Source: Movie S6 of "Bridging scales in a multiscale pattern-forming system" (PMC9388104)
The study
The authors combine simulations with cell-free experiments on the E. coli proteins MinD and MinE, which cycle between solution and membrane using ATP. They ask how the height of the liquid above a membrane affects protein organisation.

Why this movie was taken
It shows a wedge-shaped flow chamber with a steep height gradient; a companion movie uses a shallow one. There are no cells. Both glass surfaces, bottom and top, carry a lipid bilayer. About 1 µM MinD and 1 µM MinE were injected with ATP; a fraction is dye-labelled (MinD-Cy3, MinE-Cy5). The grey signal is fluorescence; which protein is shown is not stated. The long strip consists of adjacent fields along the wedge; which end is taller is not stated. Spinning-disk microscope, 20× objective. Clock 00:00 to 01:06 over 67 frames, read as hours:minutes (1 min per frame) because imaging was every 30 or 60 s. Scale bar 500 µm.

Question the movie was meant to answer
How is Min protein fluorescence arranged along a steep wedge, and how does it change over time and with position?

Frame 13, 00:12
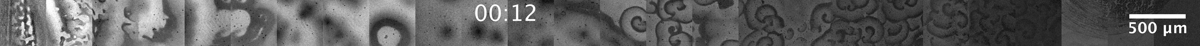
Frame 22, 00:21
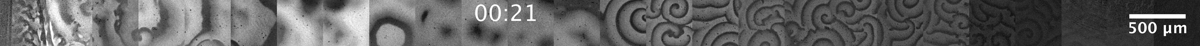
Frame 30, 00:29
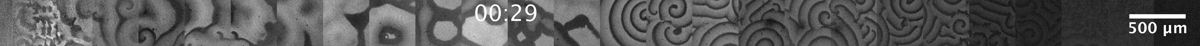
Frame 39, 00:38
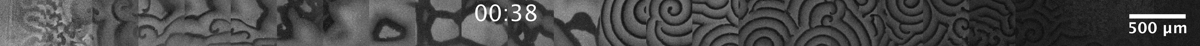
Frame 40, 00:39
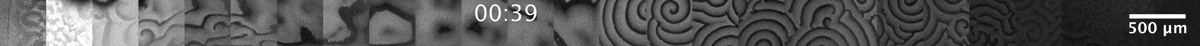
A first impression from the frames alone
Straight-sided polygonal domains may be inward-running phase waves beside outward-running spirals. Frames: rounded out-of-phase spots become polygons with straight protein-poor borders (clear at 00:38 and 00:40). In two-minute steps the borders widen and polygons shrink to small cores, while spirals keep crisp rims facing their cores. Established: some oscillating chemical media support inward-running waves, whose cells can meet along straight lines. Inference: if the period is just under two minutes, polygon borders act as line sources and centres as sinks, opposite to the spirals in the same chamber. Liquid height could select the wave type. One-minute sampling can reverse apparent motion, so the direction rests on the edge-shape argument.

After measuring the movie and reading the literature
Protein polygons probably close inward beside spirals
In a thin wedge of bacterial Min proteins, bright polygon-shaped patches have edges that face the opposite way to those of neighbouring spirals and are probably swept from rim to centre, but one picture per minute is too slow to see the direction itself.

The direction of these waves has not been filmed: every movie with such patches was taken once a minute, close to the rhythm itself. What follows is inference from edge shape.

Between the low end of the wedge and the spiral zone, Min proteins oscillate almost in phase over patches a few hundred micrometres wide, with polygonal outlines. In two-minute steps closed cores shrink in 15 of 15 tracked steps in the five fields free of caption digits. Under the caption the count is even, 17 against 18.

The firmest result is the edge. Going outward from a polygon core, brightness falls sharply and returns gently in 21 of 22 measurements on three domains; spirals and targets show the reverse in 8 of 8. The polygon polarity recurs in 27 of 30 cores in file S5 and 94% of 17 in file S7.

To turn shape into direction one needs the waveform. Spirals in S3, filmed every 30 s, appear to run outward with slow rise and sharp fall. Spirals here have the same spatial shape yet seem to run inward, so they are probably outward waves of about 1.3 min displayed in reverse. S7 supports such aliasing: its waveform flips where the apparent frequency nears zero. In 7 of 7 polygon fields the two-minute sequence has the S3 waveform, so if polygons share it, their period is just under two minutes and they close inward. Stripes that later form the polygons' lower rim also have the polarity of waves entering them. I put inward at 70%.

Against this: phase waves may have a different waveform; spiral periods differ between S3 and S6; S5 cores grow in 13 of 14 three-minute steps, which either direction explains; and phase jumps of up to half a cycle sit on 4 of 6 field seams, so straight or equidistant rims should not be argued from here. Line sources and control by liquid height are untested. Rims may lead simply because of earlier phase differences or invading faster waves.

The paper names these zones homogeneous oscillations or phase waves and blames cross-talk between the membranes. Brauns 2021, the nearest work opened, explains such phase waves without direction in the passages read. Fig. S4 also indicates that this file is the shallow wedge, so the S6 and S7 files look exchanged. Imaging the middle every 5 s would decide.

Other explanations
(a) Period slightly above 2 min, polygons opening outward: about 22%. Needs phase waves with a sharp-rise waveform, opposite to S3 spirals. Frequency along the wedge weighs only weakly against it: apparent values are 0.46-0.50 in the left fields and mostly 0.44-0.45 in the right ones, but windows differ within a field by up to 0.055, so the steady rise toward the spirals is suggestive only.
(b) Global time reversal, spirals inward and polygons outward: about 8%. Internally consistent, but needs inward Min spirals and contradicts the S3 waveform.
(c) Rims made by imaging. Jumps near half a cycle at 4 of 6 seams show that some straight rims coincide with field edges (gap between fields, illumination effect or stitching). A one-frame timing slip is not supported: one-frame shifts raise seam correlation to 0.6 at most, and late stripes cross seams without offset, though stripes parallel to the strip cannot reveal a gap. Other rims lie inside fields, so this cannot explain all polygons: about 5-10% as sole cause, about 50% as contributor to seam-side rims. These figures overlap with the direction probabilities.
(d) Given inward motion, the ordinary cause is that rims lead because of earlier phase differences or because faster waves invade from outside; preferred to active inward-wave dynamics (antiwaves), about 65:35 (inference).

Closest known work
Nearest: PMC8175580 (Brauns 2021), passages opened. Same: MinD and MinE between two membranes, near-homogeneous oscillations at intermediate height (15 um), travelling spirals at 57 um, and phase waves explained as phase-shifted local oscillations. Different: no inward direction, polygons or opposite edge polarity in the passages read; also imaged at 30-60 s. Left as new: the measured opposite polarity of polygon cores and spirals, and the probable inward direction.
PMC9388104 (source), opened: same movie, names the phase waves, gives no direction.
PMC5217063 (Caspi and Dekker 2016), passages opened: wave speed 0.6 +/- 0.2 um/s on flat bilayers; no inward polygons in what was read.
PMC9883515, abstract only: bulk flow sets Min wave direction; a different cause.
Searches for inward or antispiral Min waves and inward waves in chemical media gave no match. Inward waves in some oscillating chemical media are established knowledge, not checked here in an opened paper.

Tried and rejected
Whole-field edge curvature: mixed signs in the polygon zone, inconclusive. Core finder in spirals: 3 cores, 2 with polygon-like sign, so no control value. Core tracking under the caption: 17 shrink, 18 grow. One-minute steps: 17 shrink, 22 grow, all in the captioned fields, uninformative; four-minute steps: 14 and 15 overall, 7 of 7 shrinking in the uncaptioned fields. S5 three-minute steps: 13 of 14 grow, ambiguous by aliasing. Period drift with time does not choose an alias branch. Late two-minute skew in the polygon zone is weaker, -0.06 to -0.46, as stripes take over. Centre-minus-rim phase by field had mixed sign, so no uniform field-centred light effect. One-frame slips do not restore seam continuity. The seam test is uninformative in the spiral zone because in-field controls also fail.

